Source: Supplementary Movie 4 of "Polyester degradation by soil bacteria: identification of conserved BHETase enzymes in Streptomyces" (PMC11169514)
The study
The authors ask whether Streptomyces, filamentous soil bacteria, can act on the plastic PET and on BHET, a small building block of PET. They study a secreted enzyme, LipA, by deleting its gene in Streptomyces coelicolor M145 and by expressing three variants of it in the deletion strain.

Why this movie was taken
It is one of a set comparing a control without bacteria, wild type, the lipA deletion and three expression strains. This one shows S3: the deletion strain carrying S. coelicolor's own lipA under the semi-constitutive pGAP promoter. Precultured spores were put in rich medium (TSBS) with ampicillin and 0.25 mM BHET and spun down in a well. Single bright-field panel, no fluorescent marker, 40x, 30 °C. The paper identifies the diamond-shaped particles as BHET. Methods give one picture every 15 min for 60 h, but the printed clock (h:min:s) runs from 0:00:00 to 68:45:00. Scale bar 10 µm.

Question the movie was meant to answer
How do the bacteria and the BHET particles each change over time, if at all, when this strain is present?

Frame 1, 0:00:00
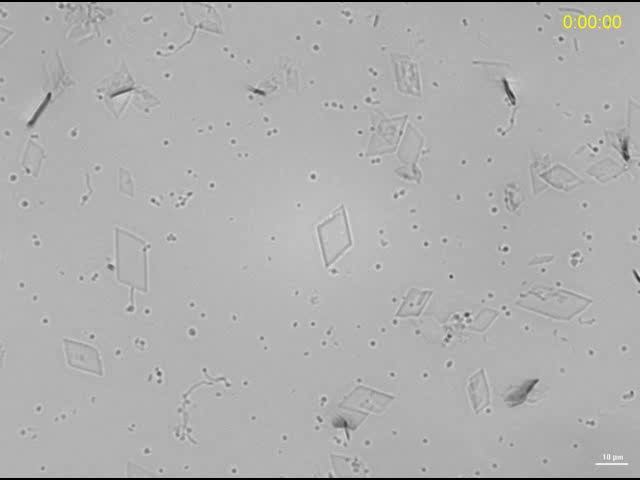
Streptomyces coelicolor begins here as scattered spores, the dormant cells from which its filaments grow. In streptomycetes generally, a spore takes up water, swells and puts out a germ tube, which extends at its tip and branches into a mycelium that feeds by secreting enzymes. LipA is one such secreted enzyme. If it acts as an esterase on BHET, it would cut the ester bonds to release MHET or terephthalate plus ethylene glycol. Because pGAP should drive lipA semi-constitutively, enzyme output probably rises with biomass. LipA itself is invisible here, so any activity must be inferred from the crystals, and simple dissolution has to be excluded with the no-bacteria and deletion controls.

At time zero, most cells are single round spores or small clumps about 1–2 µm across. A few thin, beaded filaments are probably germlings from the preculture, though unseparated spore chains could look similar. There is no mycelial network yet. BHET is present as thin diamond-shaped plates, many 10–20 µm long, with sharp corners and straight edges; the dark slivers are probably plates seen edge-on. Some spores and short filaments touch crystals, but spinning them down together could explain that, so contact is not yet evidence of attachment or attack.

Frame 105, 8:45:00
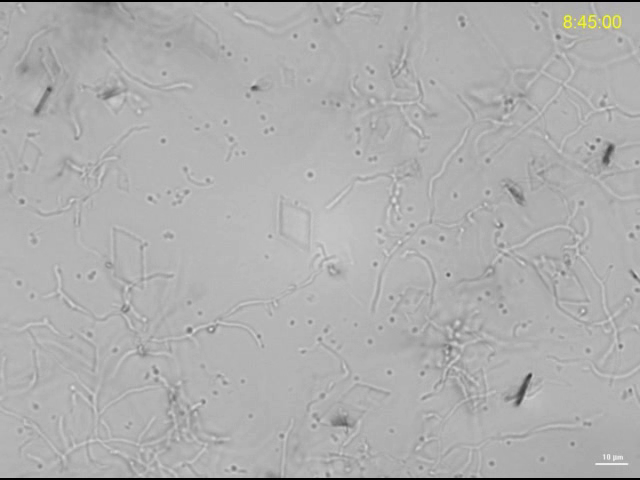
The germlings have moved into rapid vegetative growth, yet some hyphae already fail abruptly. By 1:30 short germ tubes emerge, notably from clumps and plate edges; by 4:30 they are hyphae tens of micrometres long, and by 8:45 many have branched into overlapping young mycelia. Hyphae beside the central plate lengthen by roughly 8 µm per hour, as expected for tip extension, in which new wall is inserted at the apex under turgor. Many spores remain round, so they are probably dormant or nonviable.

Between 6:00 and 6:15 the terminal 13 µm of a growing hypha, just as its tip nears the large left plate, loses its contrast at a sharp boundary and leaves a faint line on the same course. That suggests a compartment that burst or emptied behind a cross-wall. Between 7:45 and 8:00 a whole hypha below the central plate vanishes, leaving specks and thin traces; it probably lysed, or broke loose. In surface cultures of other streptomycetes, young hyphae undergo early death in alternating live and dead segments (PMC1249576).

BHET shows no clear consumption yet, since the central and large left plates keep straight edges and similar size. The central plate tips up on edge by 6:45, falls back flat and turned by 7:00, and jumps by several micrometres as its neighbouring hypha vanishes, so hyphae were probably pushing and holding it. LipA may be accumulating, but nothing here shows it.

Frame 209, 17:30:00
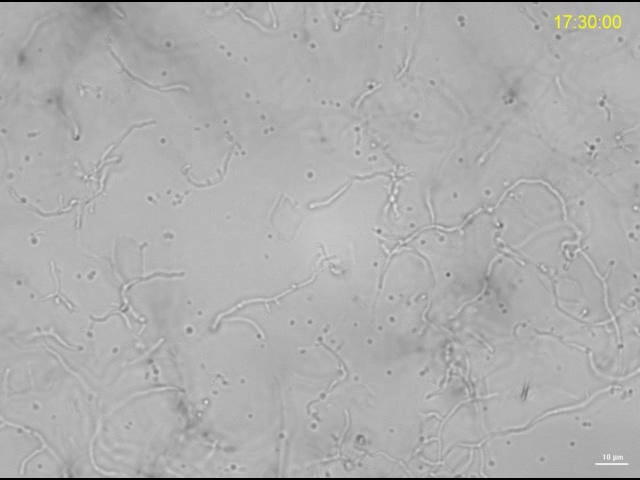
The BHET crystals are now breaking down across the field, after the traceable hyphae have stopped growing. Several plates begin to lose edges and area from about 10:00 to 12:00, including the one below the central hyphae, and loss is clearest after about 13:00. Edge-on plates thin and pale: the lower-right pair, still crossed at 13:45, is a single sliver by 14:30 and a faint remnant about half its earlier length at 17:30. Others disappear between 14:30 and 17:30. The central plate has shrunk and lost its sharp lower corners, and the large left plate has lost its upper ones, while neighbouring spores stay sharp.

The traceable tips slow from about 9:30 and most stand still by about 11:00, so the main clearance does not need continued growth here. Nutrient or oxygen limitation is one guess. One tip grows up to a corner of the central plate by 10:45 and touches it until about 11:45, but the plate then erodes along edges far from that tip. Loss away from contact fits a diffusible activity: secreted LipA could attack crystal surfaces or hydrolyse dissolved BHET, drawing more out of the solid. Plates in the no-bacteria movie are unchanged at this clock time, which makes plain dissolution unlikely, but other esterases remain possible.

Between 16:45 and 17:00 the last 12 µm of the left downward branch of the central hyphae fades at one sharp boundary, leaving a thin line on the same course. The rest of the branch and the spores keep their contrast, so a terminal compartment probably emptied.

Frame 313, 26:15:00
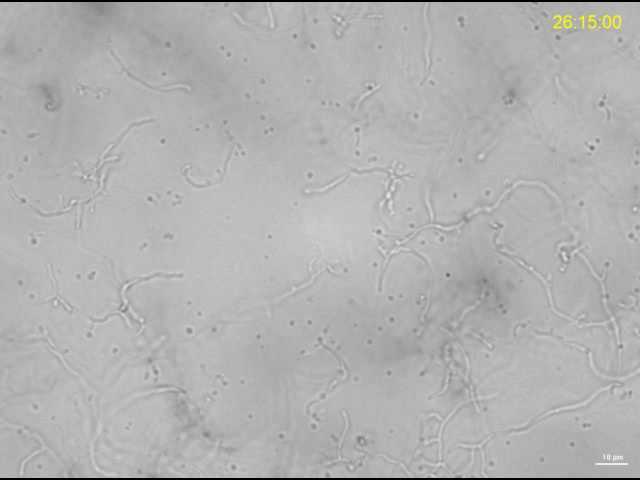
The last recognisable BHET crystals in this focal plane are now gone. The lower-right sliver disappears by 18:45. The central plate, reduced but still angular at 17:30, becomes ragged at 18:45, shrinks to a small speckled remnant by 20:30 and is absent at 21:45. A hyphal tip lies close to one former corner, but no traceable hypha crosses the plate and its whole rim recedes, so erosion is not confined to contact. Nearby spores stay sharp, which makes physical removal or focus drift unlikely. The ragged rim suggests uneven surface loss; a thin plate would fail quickly once its faces had been eaten down. This fits diffusible esterase converting BHET to more soluble products. Plates in the no-bacteria movie are still intact at this clock time, so plain dissolution is unlikely, but LipA cannot be singled out.

The mycelium hardly expands, so enzyme already secreted could suffice. Between 22:45 and 23:00 about 19 µm of the long hypha left of centre loses nearly half its contrast within one picture, together with a neighbouring curved branch, while the part toward its branched end stays distinct. The faint line left along the same course, and the sudden boundary, fit emptied compartments at least as well as bending out of focus. Most ungerminated spores remain round.

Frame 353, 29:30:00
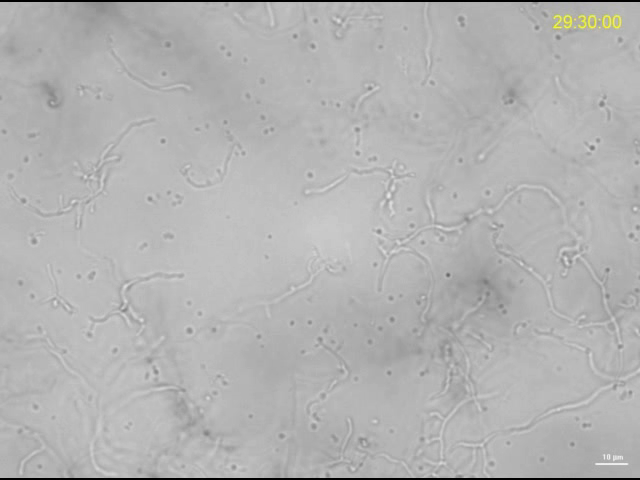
The mycelium has reached a near standstill, and no BHET crystals re-form in this focal plane. Over more than three hours, the traceable hyphae keep almost the same tips and branch points, whereas one early hypha grew about 8 µm per hour. Small bends and focus changes account for most of what shifts. The in-focus hyphae keep their outlines, so there is no sign of widespread lysis. Bright field cannot show whether they are still metabolising or secreting LipA. Nutrient limitation or a stationary-type state is possible, as is growth continuing above this plane. The round spores also stay ungerminated.

The lasting absence of crystals argues against a brief focus loss at clearance and fits BHET staying dissolved or converted, without separating the two. From 27:45 to 28:45, a few short rods, roughly 2–3 µm long, appear briefly at different places. They may be drifting hyphal fragments or contaminating bacteria; if bacteria, their esterases would be another possible influence on BHET.

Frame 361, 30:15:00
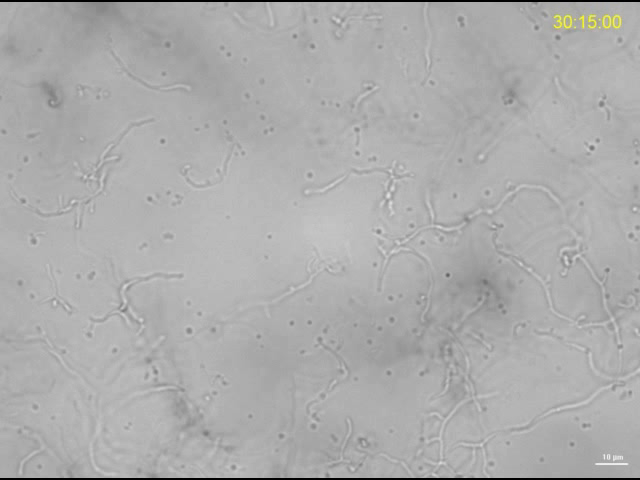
The mycelium stays at its standstill, with no measurable growth over these 45 minutes. At the early rate of about 8 µm per hour, each active tip would have advanced roughly 6 µm, more than half the scale bar. The traceable tips beside the right-hand branched hyphae and around the left-hand mycelia hold their positions to within about a micrometre, and no new branches appear. Tip extension in this plane has therefore nearly stopped, probably because nutrients or oxygen have become limiting, though growth above the plane remains possible.

The hyphae also keep continuous outlines, so arrested growth is not being followed by visible lysis, and the round spores remain ungerminated. No BHET plates return, which adds only a little more time to the lasting clearance. With no solid substrate left in view, bright field can no longer report whether LipA is still active.

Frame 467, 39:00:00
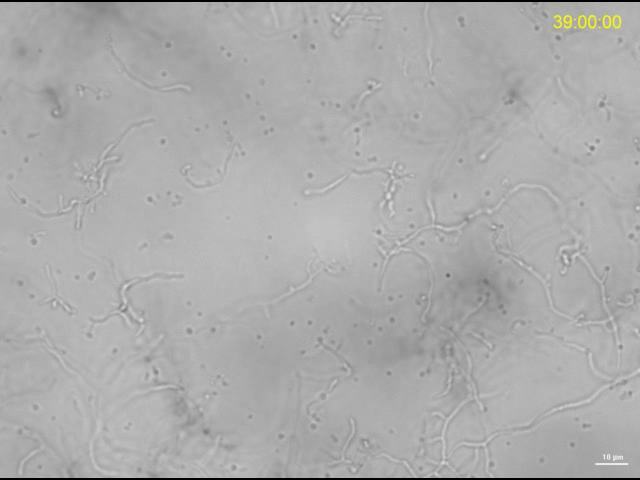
The in-focus mycelium stays arrested for another 8 h 45 min, long enough for a tip at the early 8 µm per hour to have advanced about 70 µm. The traceable branched hyphae instead keep nearly the same tips and branch points, which makes a brief pause unlikely. Nutrient or oxygen limitation remains my best guess. Faint filaments do shift or appear at the edge of focus, so slow growth out of this plane is still possible.

The lower-central hypha keeps its bend and the short pale gap between its two arms, both already present when the interval began. The bright segment beside the gap neither shrinks nor spreads, so this is a stable break in contrast rather than new damage; an emptied stretch or a dip out of focus could look the same. The pale end of the central downward branch also stays a faint line beyond the same sharp boundary. Neighbouring hyphae keep their outlines, so there is no general lysis. Most round spores remain ungerminated.

No BHET crystals return. Isolated short rods still appear briefly, so hyphal fragments or contaminants remain unresolved; LipA activity is unreadable without visible substrate.

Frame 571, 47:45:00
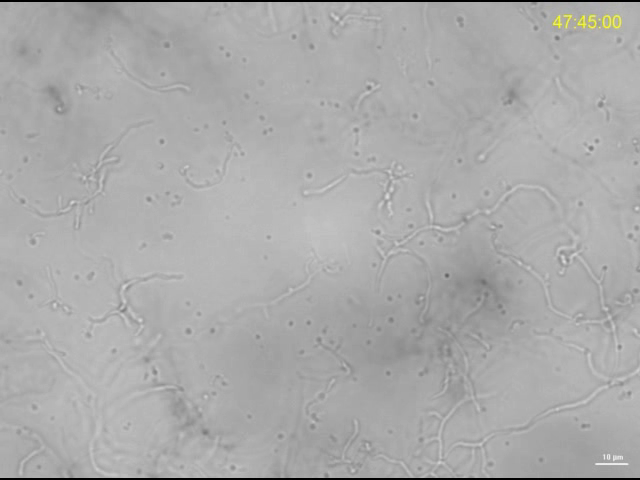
The mycelium remains arrested, with no measurable tip extension in this plane over a further 8 h 45 min. The branched hyphae at left and right keep the same tips and branch points, and most spores stay round. The stop has now lasted far longer than the early burst of growth, so lasting nutrient or oxygen limitation still seems the likeliest cause.

The hyphae show no general lysis. The kinked lower-central hypha keeps its gap without its arms visibly disintegrating, which argues against spreading breakdown there. A thin hypha at the top edge and the side branch rising from the long central hypha become fainter; they probably tilted out of focus, though loss of contents is possible. No new spore chains are recognisable either; S. coelicolor usually sporulates on aerial hyphae, not submerged ones.

BHET crystals remain absent, so clearance persists, but this adds no fresh evidence about LipA.

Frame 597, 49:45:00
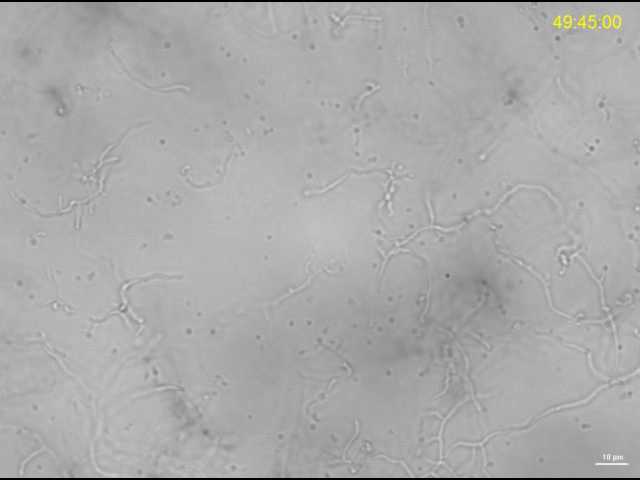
The mycelium remains arrested: its traceable tips and branch points hold still for two more hours, when a tip at the early rate would have advanced about 16 µm. The faint thin line of about 13–15 µm between the two branched mycelia at left is not new growth. It follows the course of the hyphal end that lost its contrast at about 6:15 and still starts at the same sharp boundary, so it is probably the wall left by an emptied compartment. Small changes in its clarity come from focus. Its persistence for nearly two days suggests that such a remnant is not quickly broken down or carried away.

Two small bodies between these mycelia and the central hyphae disappear late in the interval, probably because unattached spores or fragments drifted away; germination is not seen there. Short rods still appear briefly, one near the lower-left mycelium at 48:45, and their identity remains unresolved. Other hyphal outlines show no spreading lysis, and no BHET crystals return, so clearance persists without new information about LipA.

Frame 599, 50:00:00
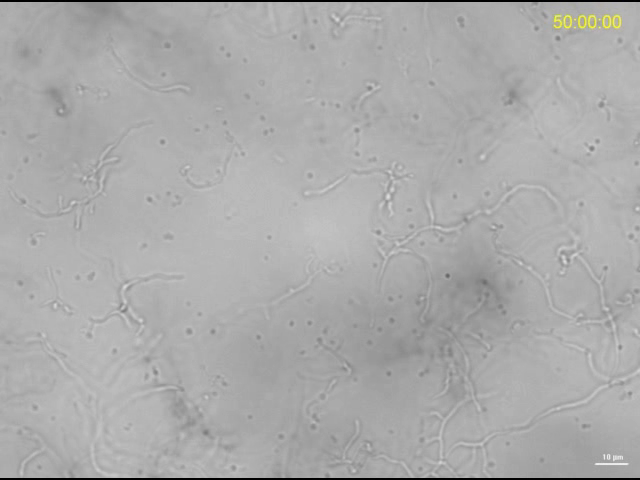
The mycelium shows no measurable change in these 15 minutes, and the traceable tips and branch points of the right-hand hyphae and left-hand mycelia hold still. Even a tip growing at the early rate would have advanced only about 2 µm, so this step merely agrees with the long arrest already seen. The faint line between the two left-hand mycelia keeps the same course and the same sharp start, as expected for a leftover hyphal wall rather than a growing hypha.

Short rods, about 2–3 µm long, now lie beside the small row of spores above the central hyphae and in open medium to their left, where none was visible 15 minutes earlier. They probably drifted in, since nothing nearby grew or broke to produce them, but fragments and contaminating bacteria still cannot be told apart. The other hyphae keep the outlines they had, and no BHET crystals return, leaving current LipA activity unreadable.

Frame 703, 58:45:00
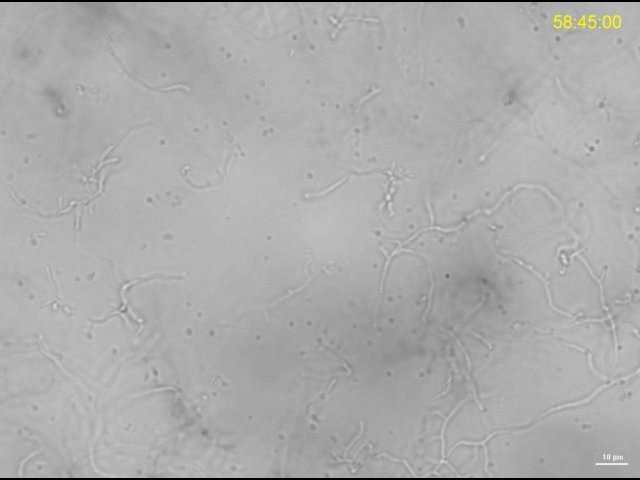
The mycelium stays arrested for another 8 h 45 min, but some hyphae now look paler along parts of their length. The upper-left hypha and the upper arm of the left-hand mycelium each lose roughly a sixth of their contrast, while spores lose less and the right-hand hyphae hardly change. In streptomycetes generally, cross-walls divide hyphae into long compartments, and older compartments can die and empty while neighbours survive. Slow loss of cytoplasm, which would lower refractive contrast, is therefore possible here, though a gentle tilt out of focus could look the same. Neither change has the sudden, sharp boundary expected of a compartment that bursts.

The left downward branch of the central hyphae becomes somewhat clearer, and the thin line continuing below its thicker part is still there. That line follows the end that faded abruptly at 17:00, so it is probably the remnant of an emptied compartment, now in slightly better focus, and not renewed tip growth. The rods seen at 50:00 have left their places, which supports free drift. Most spores remain round and BHET crystals stay absent, leaving LipA activity unreadable.

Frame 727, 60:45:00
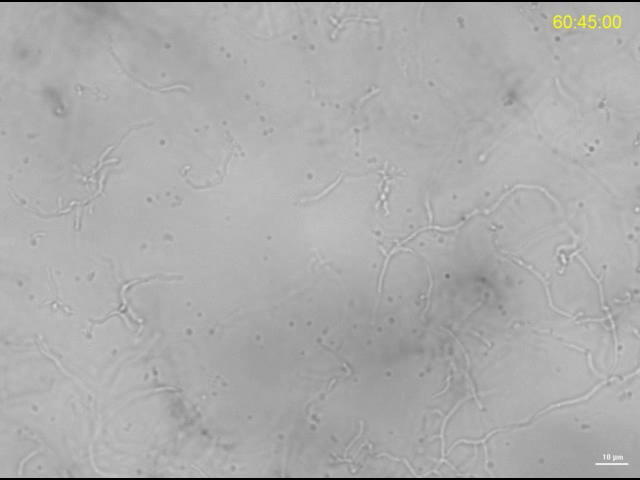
The mycelium stays arrested, but one hypha changes suddenly. Between 59:00 and 59:15 the remaining distinct part of the hypha left of the central branches loses about a third of its contrast within one picture, and its short branched end shifts at the same moment; by 60:45 only that end and a faint trace of its course remain. A rupture that released turgor and contents would explain both the sudden fading and the jerk, whereas swinging out of focus would explain the displacement alone as well. The far half of this hypha faded in the same one-step way at about 23:00, which makes loss of contents the likelier reading, though focus cannot be excluded.

Above it, the mycelium with the beaded branch shifts about 2 µm as a unit after 60:30, so this is drift or a tug rather than tip growth. The upper arm of the left-hand mycelium stays as pale as at 58:45. The central and right-hand hyphae keep their branch points and measurable tips, and most spores remain round. BHET crystals stay absent, adding nothing new about LipA.

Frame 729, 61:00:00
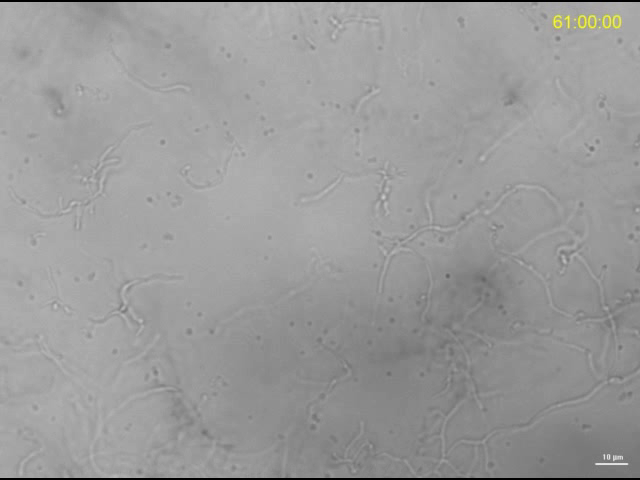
The mycelium has not grown; hyphae lying just outside the plane have come into view. Within 15 minutes, when a tip at the early rate would add about 2 µm, a hypha of roughly 18 µm becomes visible between the two right-hand branched hyphae, and faint ones sharpen at the right edge and in the lower-left mycelium. Several distant places change together while the main branch points stay put, so a small focus shift explains this better than growth or separate movements.

The hypha left of the central branches is also traceable again over about 40 µm, so its wall still follows its old course and the hypha was not carried away. Its contrast stays well below that before 59:00, however. An emptied hypha can leave such a visible wall, so rupture is not excluded.

The colony is thus deeper and denser than this plane suggested, so the arrest I reported applies only to tips I could follow. No BHET plates appear at the slightly different depth either, extending the clearance modestly without identifying its cause.

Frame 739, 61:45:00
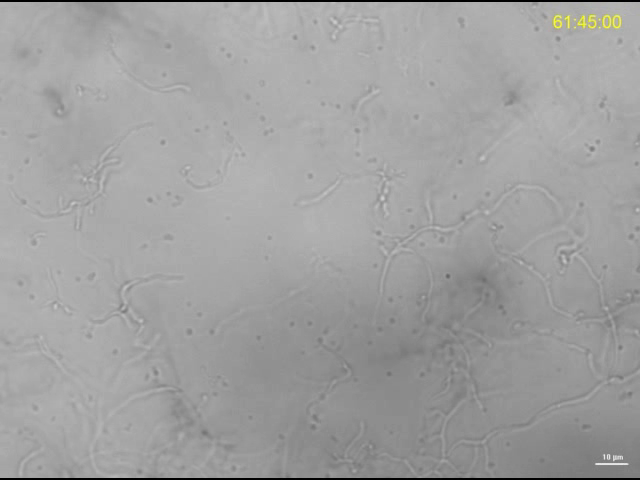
The mycelium remains arrested in this plane. Over 45 minutes, a tip at the early rate would have advanced about 6 µm, yet the traceable tips and branch points of the central, left and right-hand hyphae stay in place.

Several out-of-plane hyphae fade together: the faint upper continuation of the side branch on the long central hypha, the thin filaments near the right edge, and parts of the hypha left of the central branches. Neighbouring hyphae keep their contrast and none of these segments is displaced, so a partial return of the 61:00 focus shift explains this better than lysis. It also supports a mycelium that slopes through depth, leaving growth elsewhere untested.

Short rods newly appear below the top-edge hyphae and across a lower-left hypha. Drift is the likeliest reason, but whether they are fragments or contaminants stays unresolved. BHET crystals remain absent, which says nothing new about LipA.

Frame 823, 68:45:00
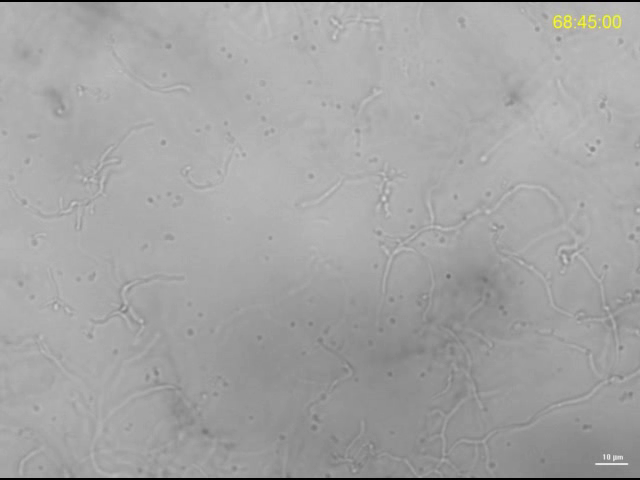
The mycelium ends the movie still arrested. In these seven hours a tip at the early rate would have advanced about 56 µm, yet the central, left and right-hand hyphae keep their branch points and traceable tips. Most round spores remain ungerminated. Many hyphae keep continuous outlines, but the pale ends on the central branch and on the left mycelium persist beyond their sharp boundaries, so loss of contents was probably local and permanent rather than general.

The hypha left of the central branches stays faint, while the faint continuation of the side branch on the long central hypha becomes easier to follow. Such opposite changes suggest hyphae tilting or sagging through focus, added to earlier loss of contents in the first. The rods seen at 61:45 have left their places, which fits drift.

No BHET crystals return, so clearance has lasted about 47 hours. Overall, growth came first and the traceable tips stopped by about 11:00; crystal loss followed mainly between about 13:00 and 21:45, and the standstill continued. In the no-bacteria movie the plates persist to 68:45, so bacteria appear to be needed. The deletion strain's plates also vanish, but later, mostly between about 18:00 and 28:30. LipA could therefore speed clearance without being the only enzyme at work.

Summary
*Streptomyces coelicolor* grows from spores into branching hyphae that feed by secreting enzymes; here pGAP should drive production of one of them, LipA, from the strain's own gene. If LipA cleaves BHET's esters, enzyme diffusing from hyphae could dissolve crystals at a distance. At 0:00:00 spores and a few short filaments lay among sharp-edged BHET plates. Germ tubes were visible by 1:30 and branched young mycelia by 8:45, with tips extending at about 8 µm per hour. Traceable tips slowed from about 9:30, and most stood still from about 11:00 to 68:45. The plates stayed largely sharp to 8:45, began losing edges at about 10:00 to 12:00, and broke down mainly between 13:00 and 21:45: edge-on plates thinned, and the central plate became ragged, shrank to a speckled remnant by 20:30 and was gone at 21:45. Some hyphal segments lost contrast suddenly, at about 6:15, 17:00, 23:00 and 59:15, and at least the first two left thin lines beyond sharp boundaries. These were probably compartments that emptied, while neighbouring hyphae persisted.

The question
The movie answers the descriptive question clearly for the visible plane: the bacteria germinate, branch and then stop extending, while the BHET plates persist at first and then disappear. The 0:00:00 and 8:45:00 frames show plates before and during growth; 14:30 to 21:45 show their loss; 29:30 to 68:45 show lasting absence. It answers only partly for the whole well, because hyphae, and possibly crystals, lie outside focus. It does not by itself answer why the plates vanish, but the companion movies help. Without bacteria the plates persist to 68:45, so plain dissolution is unlikely. With the lipA deletion the plates also vanish, mostly between about 18:00 and 28:30. Other activities can therefore clear BHET, and the earlier loss here fits LipA speeding it, although one field per strain and different growth in each leave that unproven.

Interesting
1. Crystals erode along edges far from hyphae, after a lag of many hours, although some plates, including the central one for a time, are touched by hyphae. A diffusible esterase reaching a sufficient level could explain this. I am confident that loss is not confined to contact and only moderately of the cause. Cell-free supernatants from successive times, including from the deletion strain, could be added to fresh plates while MHET and terephthalate are measured.

2. Traceable tips stop by about 11:00, before most BHET disappears, and stay arrested for more than two days in rich medium. Oxygen or nutrient limitation is my guess. Because most clearance follows the stop, enzyme already secreted, or still secreted without growth, could suffice. The arrest is clear for in-focus tips but uncertain for the colony. Z-stacks, a viability stain, fresh medium or aeration, and a BHET-free well would test it.

3. Single hyphal segments fade within one 15-minute picture, some at a fixed boundary that leaves a faint line for days. Bursting or emptying of one compartment, held back by a cross-wall, is the likeliest reading for the two sharp-boundary cases; bending out of focus remains possible for the later ones. Early death of alternating segments is known from surface cultures of other streptomycetes (PMC1249576). Such lysis might also release intracellular esterases. Membrane-integrity and cross-wall stains during imaging would test this.

